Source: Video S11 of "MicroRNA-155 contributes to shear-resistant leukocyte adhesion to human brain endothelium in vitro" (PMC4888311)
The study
The authors raise or lower microRNA-155 in a human brain endothelial cell line, hCMEC/D3, and test how leukocytes interact with it under flow.

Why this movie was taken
It belongs to the set with endothelium treated with the cytokines TNFα and IFNγ (1 ng/ml, 24 h). The caption says the flowing cells are THP-1 (human monocytic line) over endothelium given a control scrambled pre-miR. The file order suggests it could instead be Jurkat T cells over pre-miR-155 endothelium, so cell type and transfection are unsure. Leukocytes carry the dye CMFDA (green, FITC channel); the endothelium is unlabelled and not visible in this channel. Single panel; the small green arrowheads are a fixed overlay, not cells, and the caption does not explain them. Flow is 0.5 dyn/cm² for 5 min, then 1.5 dyn/cm² for 30 s. 10x objective, 40 images per min, recording time 5.5 min, field 640 × 480 µm. No clock or scale bar is visible.

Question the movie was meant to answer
How do the labelled leukocytes behave on this endothelium during low flow and after flow is raised, and how many remain in place?

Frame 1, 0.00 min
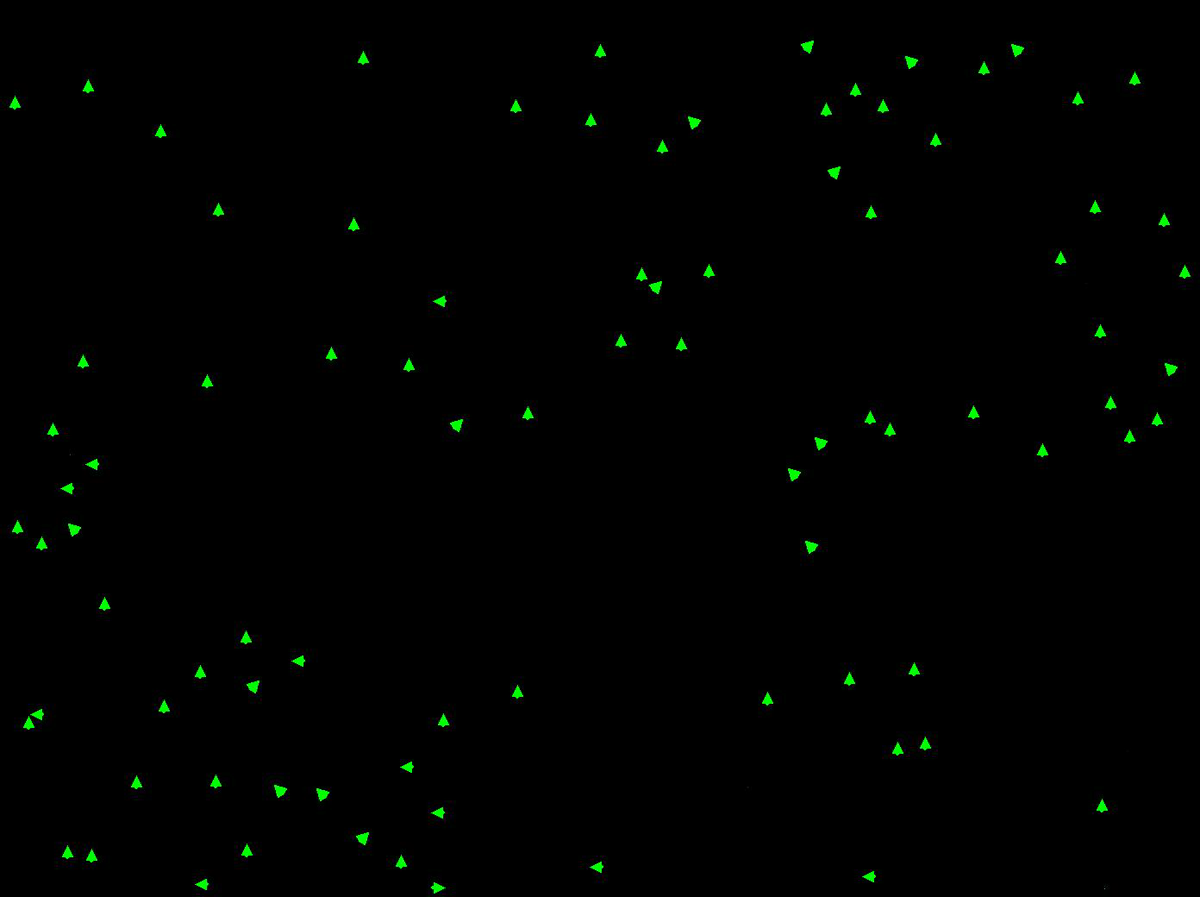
The system is a monolayer of human brain endothelial cells (hCMEC/D3) lining a flow chamber, with leukocytes, THP-1 monocytes according to the caption but possibly Jurkat T cells, carried over it. A day of TNFα and IFNγ normally drives NF-κB and STAT1 signalling in endothelium, raising VCAM-1 and ICAM-1 on its surface. Passing leukocytes can then be captured by α4β1 integrin binding VCAM-1, and held firmly once α4β1 and LFA-1 are activated and bind VCAM-1 and ICAM-1. Each bond must form during brief contact and then resist drag. The 0.5 dyn/cm² phase therefore tests capture and accumulation, and the step to 1.5 dyn/cm² triples the wall stress and tests bond strength. In the study, miR-155 is varied in the endothelium to ask whether it tunes this adhesiveness.

At this moment the endothelium appears to hold no leukocytes: no convincing CMFDA-labelled cell body is visible, even in the close-up, so the assay starts from an essentially empty surface. The monolayer is unlabelled, so its integrity and activation cannot be judged here. The nearly ninety fixed arrowheads are annotation; they probably mark where cells will later be scored, but that is a guess until labelled cells appear beside them.

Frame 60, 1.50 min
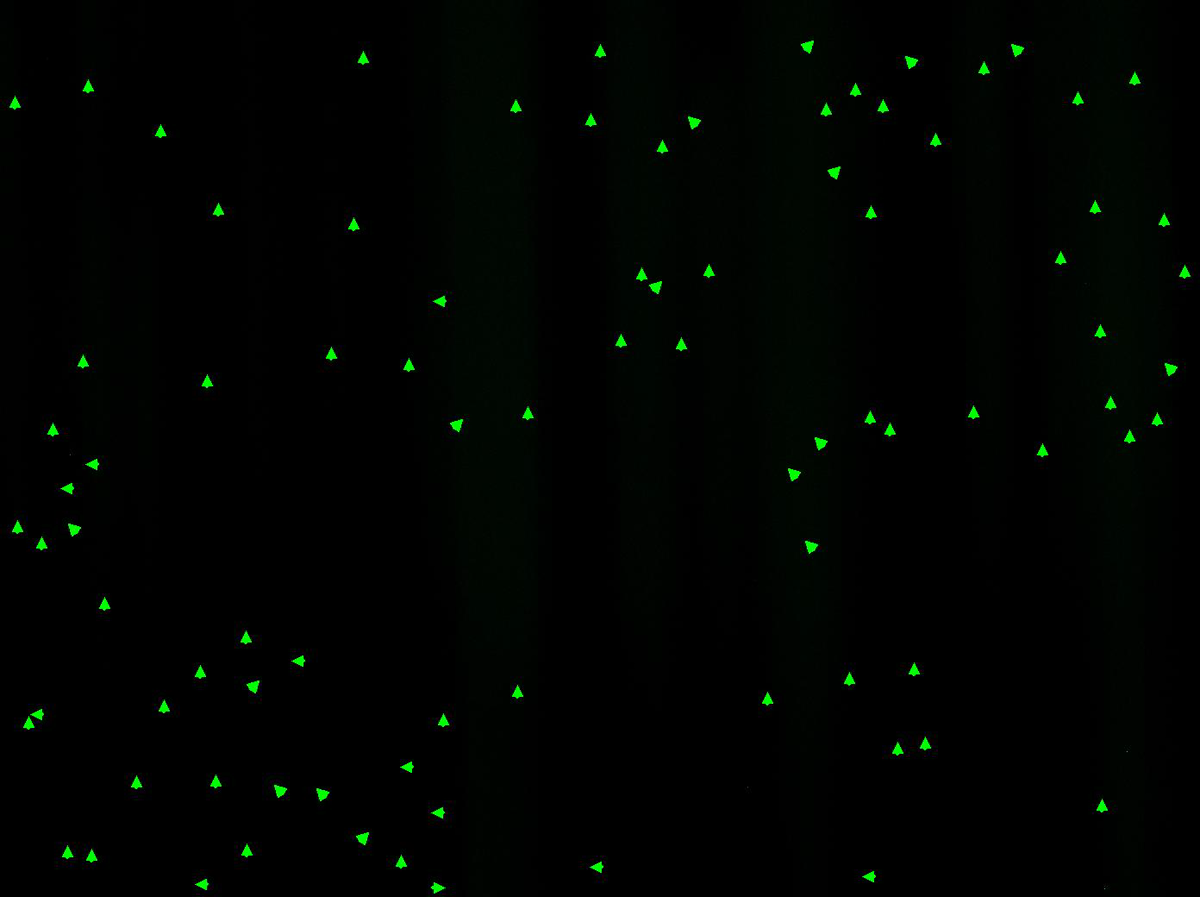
The endothelium still holds no convincing arrested leukocyte 1.5 min into the movie, nominally still in the 0.5 dyn/cm² phase. What is new is a set of very faint, parallel bands running along one axis of the field. These are probably CMFDA-labelled leukocytes arriving in the stream: cells carried above the focal plane move far during one exposure, so their dye smears into broad, dim streaks along the flow. The bands are wider than a cell, which fits defocus, but uneven background or compression could also produce them, and no single cell can be followed.

If they are cells, they are passing without binding. Capture needs a leukocyte to come close enough to the endothelium for α4β1 to meet VCAM-1, and cells still high in the stream would not get that chance. The lack of adhesion so far therefore probably reflects late delivery as much as low adhesiveness. No cells yet sit beside the arrowheads, so their meaning remains untested.

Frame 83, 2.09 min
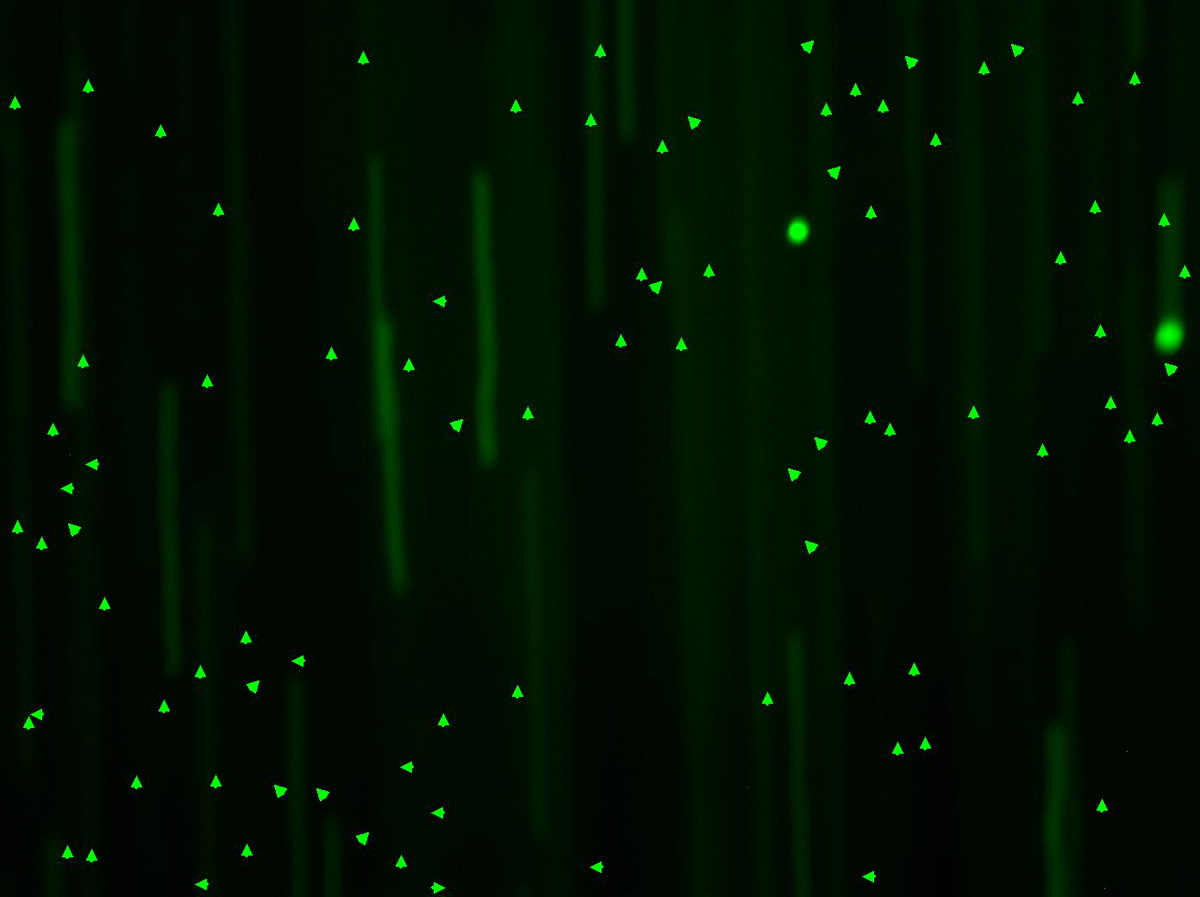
The endothelium has its first apparent captures: two CMFDA-labelled leukocytes, absent moments earlier, now appear as compact, bright bodies about 12 and 16 µm across. One sits at the end of its own faint trail, as if it was swept in and braked within a single exposure. That would set the flow direction from the trail toward the cell, and suggests abrupt tethering, probably through α4β1 on VCAM-1. Each is caught in only one image, so whether it will hold, roll or leave is open.

Delivery has changed too. From about 1.9 min, leukocytes leave narrower, sharper streaks, so more now travel near the endothelium, within reach of its ligands; this supports reading the earlier faint bands as cells higher in the stream. Many streaks span roughly 150 µm, implying at least 100 µm/s at 1.5 s per image, so these cells are not slowed by bonds. One captured cell lies beside an arrowhead, weak support for the scoring guess; the other has none adjacent.

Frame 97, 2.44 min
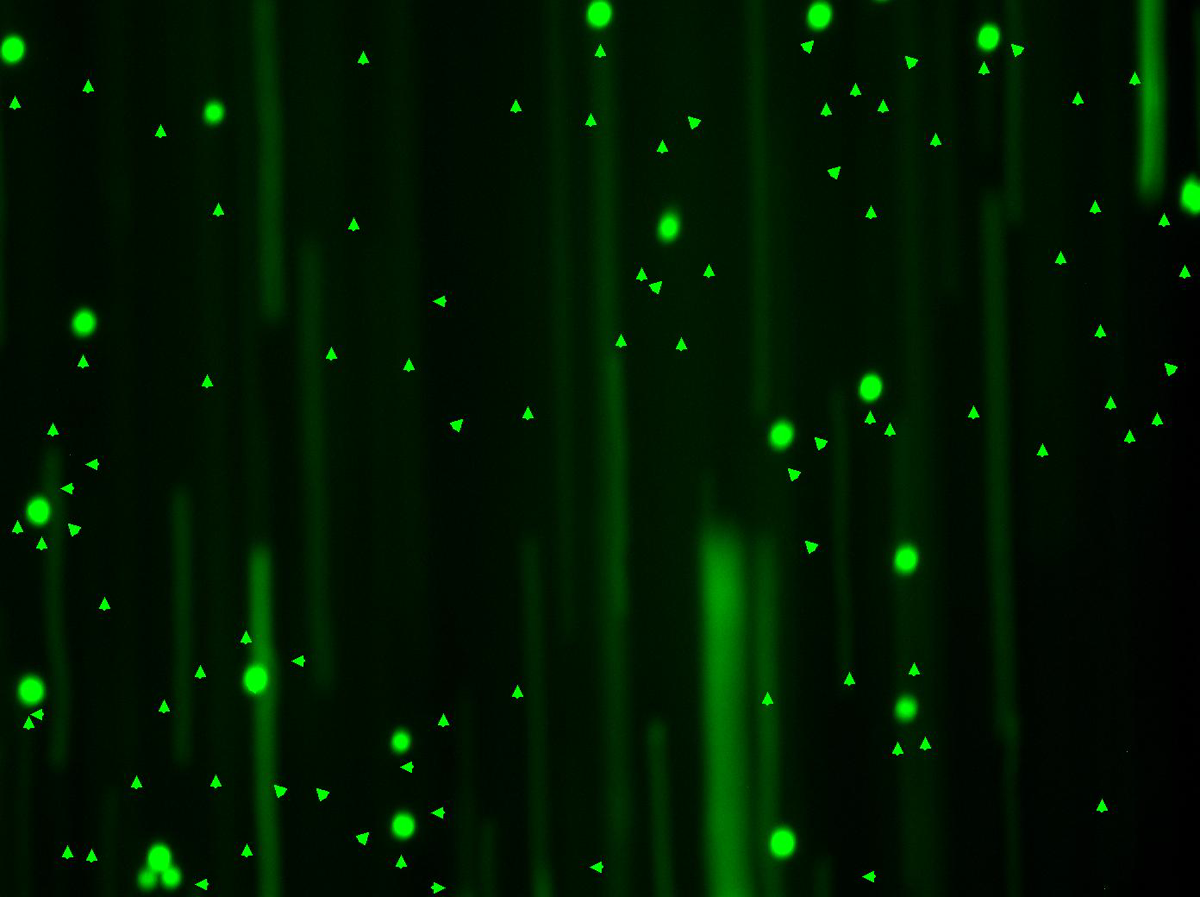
The cytokine-treated endothelium is now recruiting quickly: about twenty CMFDA-labelled leukocytes sit on it, against two about 20 s earlier, at nominal low flow. Many still stream past, so contact permits capture without guaranteeing it.

Capture has graded outcomes. One cell brakes over several images, moving about 22, 24, 11, 6, then 1-2 µm, while about a dozen cells keep their places through several images with only micrometre-scale creep. Bonds probably accumulate under each cell, perhaps α4β1 first and then activated α4β1 and LFA-1, until they balance drag. Other cells fail: one rolls or slips about 150 µm downstream over some ten images, roughly 10 µm/s on average but in uneven steps, stretches into a short smear and is gone. Three touching cells appeared together, either a travelling clump or cells catching one another.

The first two captures did not hold: both moved on in uneven steps, at roughly 5-20 µm/s, and were gone within about 8 s. A tether that brakes a cell abruptly can therefore still give way to rolling and loss. Many held cells now lie just off arrowhead tips, strengthening the scoring guess.

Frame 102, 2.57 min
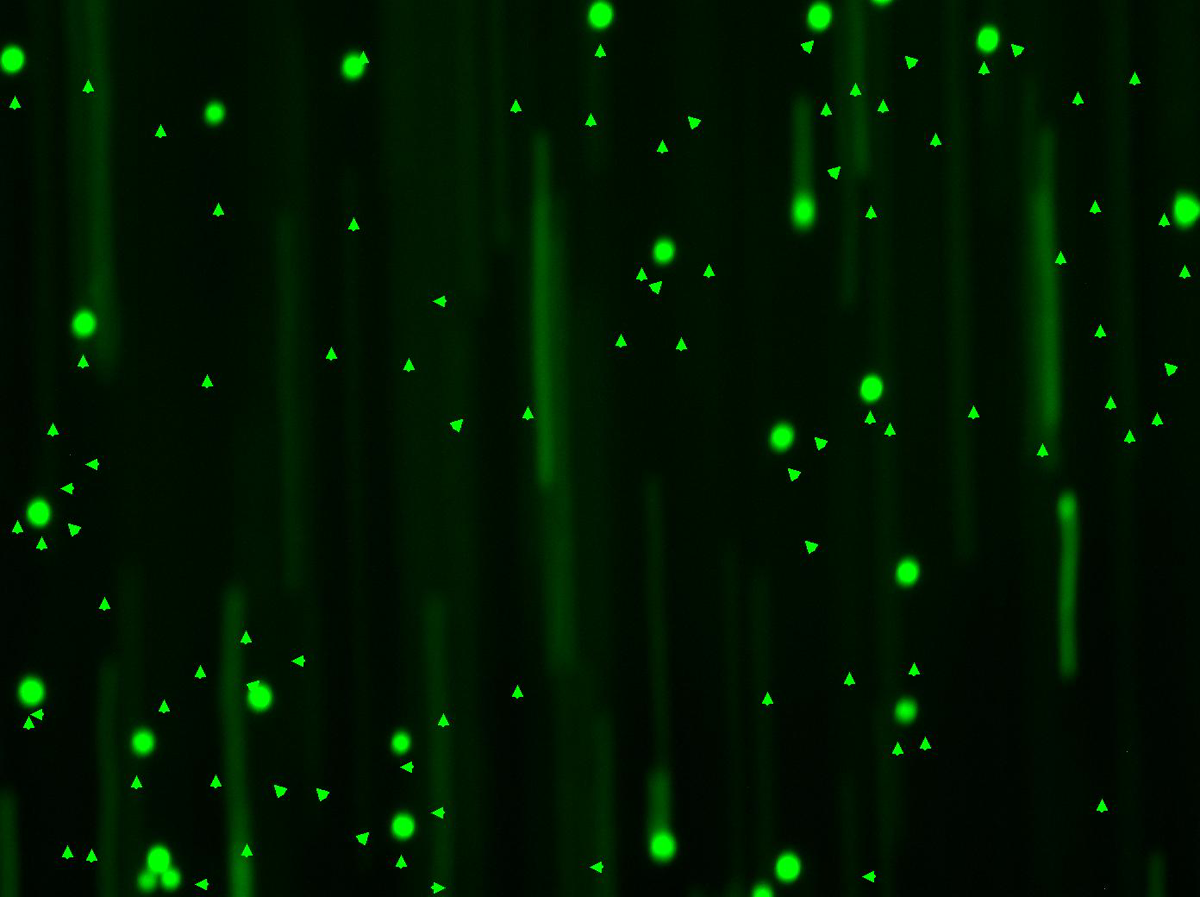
The endothelium is now turning contacts into stable adhesion. About 27 leukocytes sit on it, against 22 some 8 s earlier, and every body followed from then, apart from those cut by the field edge, is still bound. Roughly a dozen barely move, while several others creep 6–13 µm downstream, mostly early on.

The newcomers show how arrest develops. One moves about 10, then 5, then 3 µm per image; another slips about 8 µm, then almost stops. Such progressive braking under presumably constant flow suggests that bonds form under the cell faster than they break, with integrin activation or cell flattening possibly adding grip; neither is visible here. Two more sit at the ends of upstream trails, freshly slowed, so their fate is open.

Capture can still fail: one leukocyte brakes, apparently advances about 35 µm, then smears over nearly 100 µm within one exposure, probably because its few tethers broke before reinforcement. Others stream past unbound, so accumulation reflects selective stabilisation as well as delivery.

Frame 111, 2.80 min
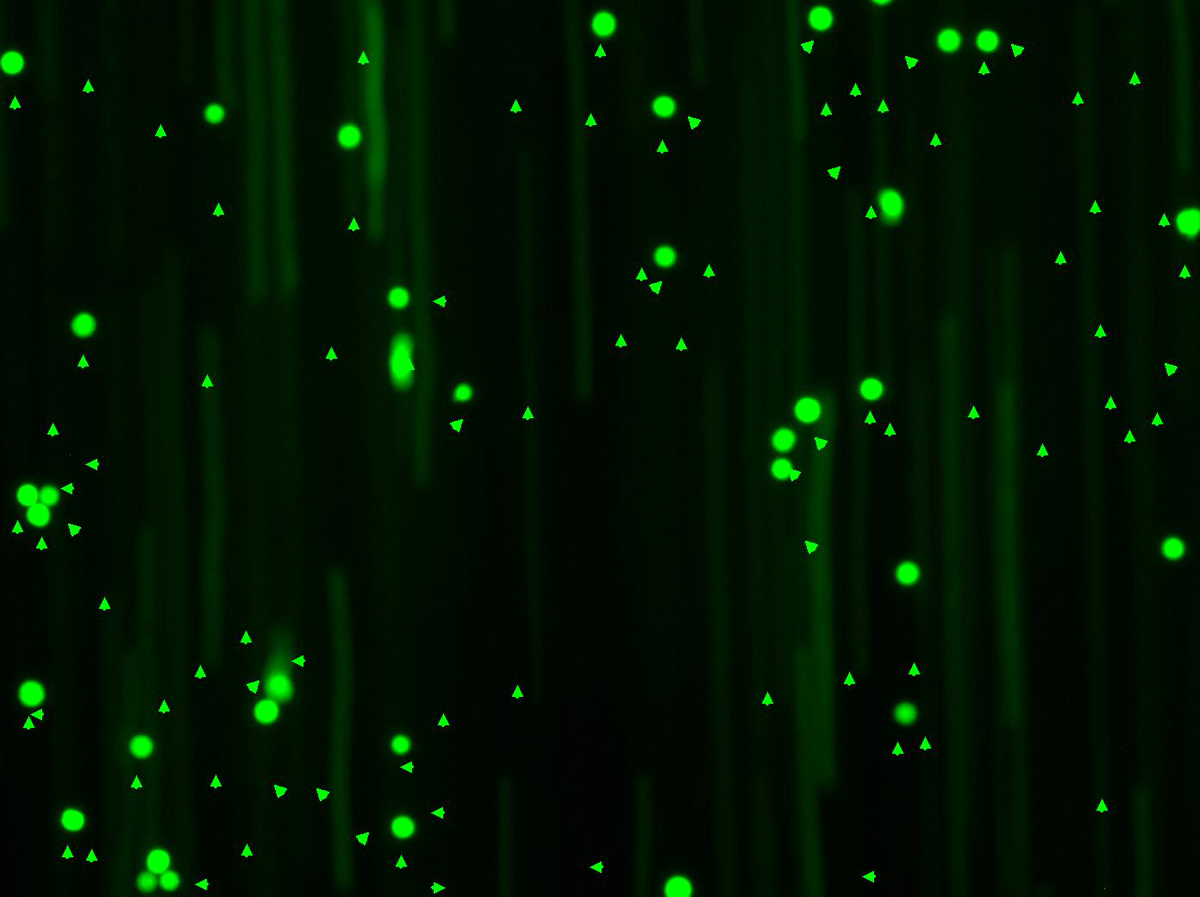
The endothelium keeps accumulating leukocytes, about 37 against 27 some 14 s earlier, still at nominal low flow. Most earlier cells barely shift, but bound does not always mean arrested: one rolls or creeps about 37 µm downstream. Of the two freshly braked cells, one slows but keeps moving, about 23 µm in all. The other apparently breaks loose, travels about 90 µm within 3 s, then stops beside an adherent cell. Bonds can evidently fail and re-form, probably before integrin-mediated grip becomes firm.

Several newcomers settle touching or close beside bound cells, building two groups of three. Locally dense VCAM-1 or ICAM-1, flow disturbed by adherent cells, or leukocyte–leukocyte binding could explain this; arrival as clumps is also possible.

Capture remains selective. At one site, a braked cell apparently slips away and a slightly offset one then holds, while a cell briefly joining a group is soon gone. Two cells near the downstream edge are also lost from view, by exit or detachment.

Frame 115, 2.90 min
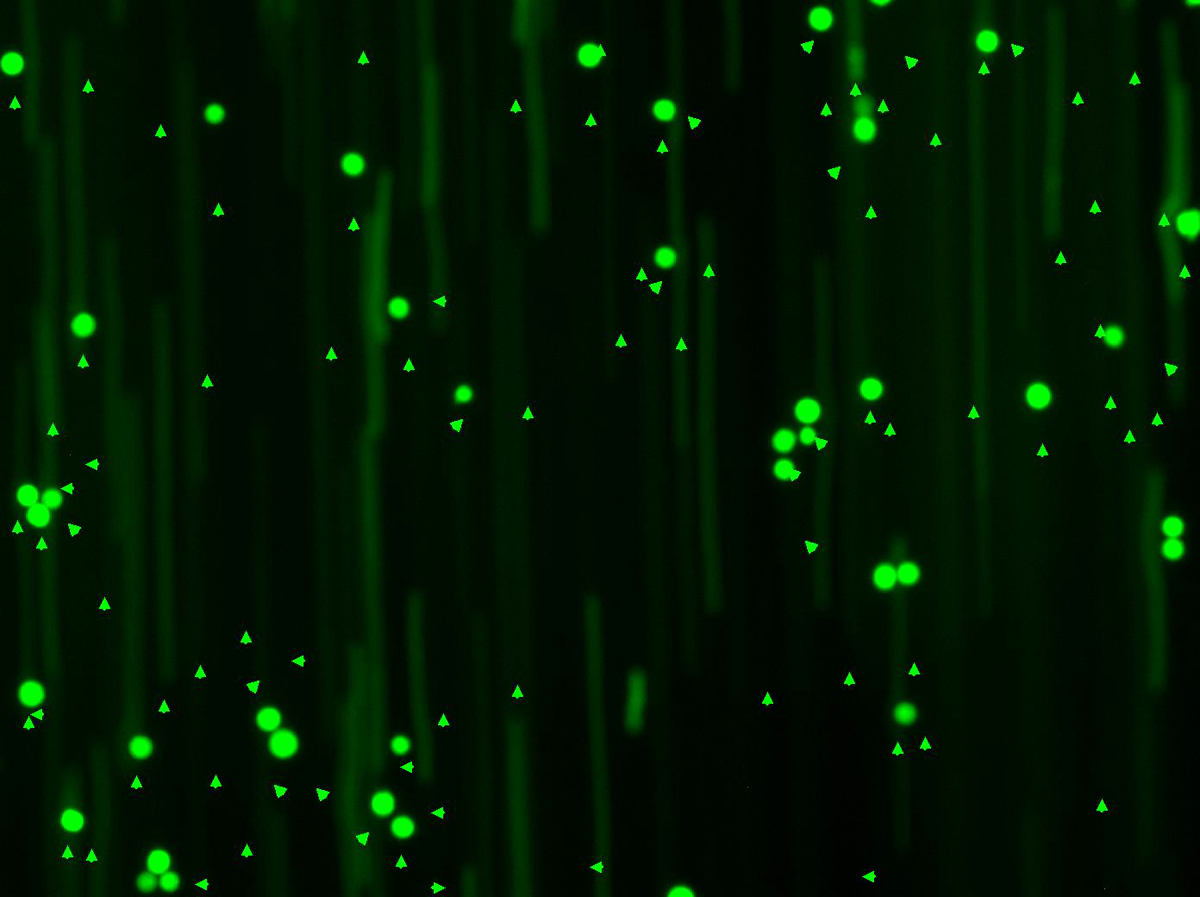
The endothelium keeps gaining leukocytes, about 41 against 37 some 6 s earlier, but this is a net result of captures and failures. About seven cells are newly held, while at least two earlier ones have gone. One had braked progressively from about 20 to 9 µm per image before it was lost, so slowing need not lead to arrest. Another apparently let go, travelled about 185 µm along the same flow line within 3 s, and stopped beside a bound cell; a different cell arriving in that lane is possible. Such recapture would suggest that its ligand-binding capacity survived detachment.

Four newcomers touch or nearly touch bound cells, one directly upstream and another just downstream. This strengthens the case for local recruitment, probably by slowed flow around bound cells or leukocyte–leukocyte contact, over clumps arriving together, because these neighbours were already in place. Contact alone does not anchor: one cell slides about 30 µm around its neighbour, slowing at the end. Most older cells remain fixed.

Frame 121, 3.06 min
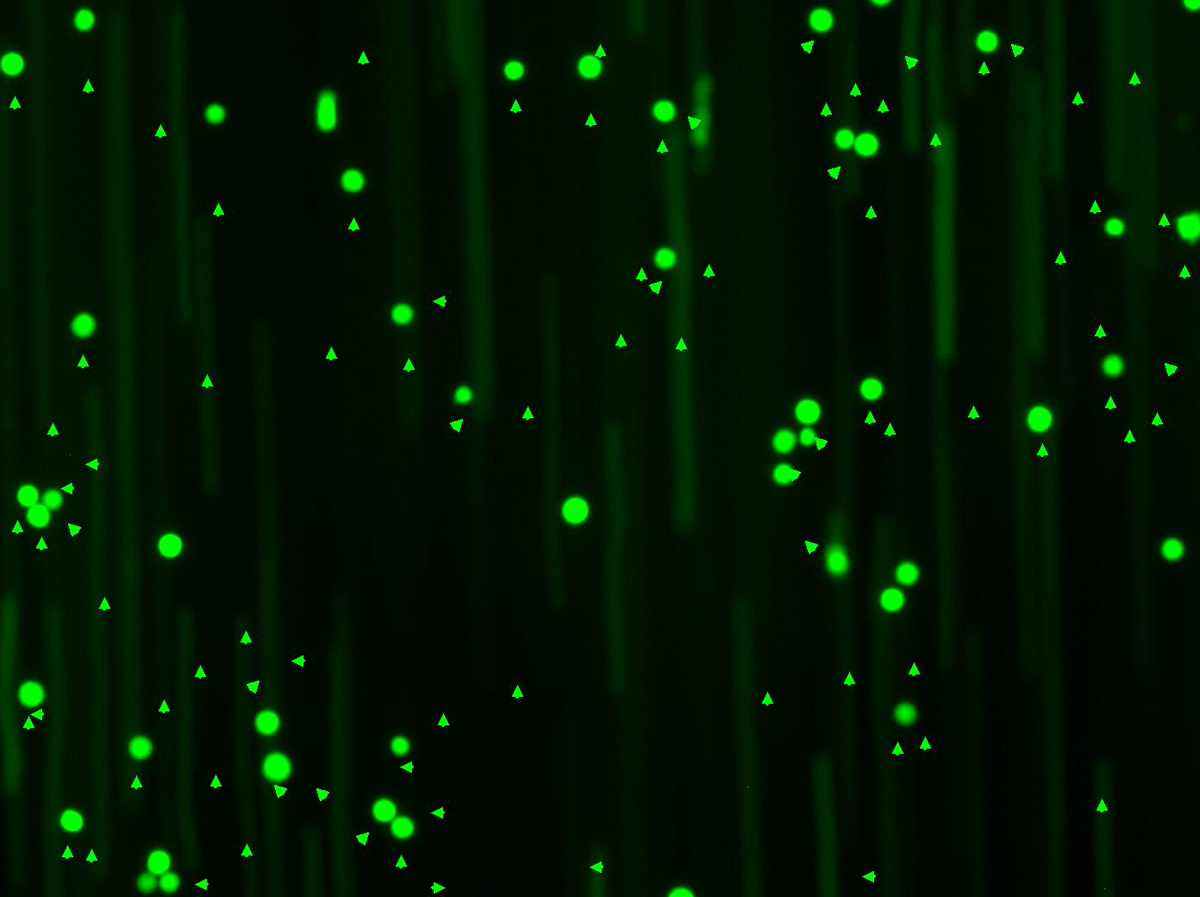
The endothelium continues to gain leukocytes, about 47 compact bodies against roughly 42 some 9 s earlier, with most older cells still bound. Six newcomers remain, and one shows the braking pattern again: about 18 µm, then only 2–3 µm per image, as expected if its bonds become numerous enough to balance drag. Two further cells are still smeared by motion, so their capture is undecided.

Contact with a bound neighbour gives only conditional help. One newcomer stays beside an adherent cell, but the upstream member of a touching pair is lost, and a cell joining another group is gone within about 3 s. This weakens the case for leukocyte–leukocyte binding as a strong anchor; the endothelial bonds probably decide survival. Elsewhere a leukocyte rolls or creeps about 33 µm over several images, then slips nearly 30 µm within one image, blurring into a roughly 50 µm smear; its bonds are failing or turning over fast, and whether it has detached is still open.

Several bound cells creep 8–15 µm downstream, some toward arrowheads just ahead, suggesting that the arrowheads mark later positions.

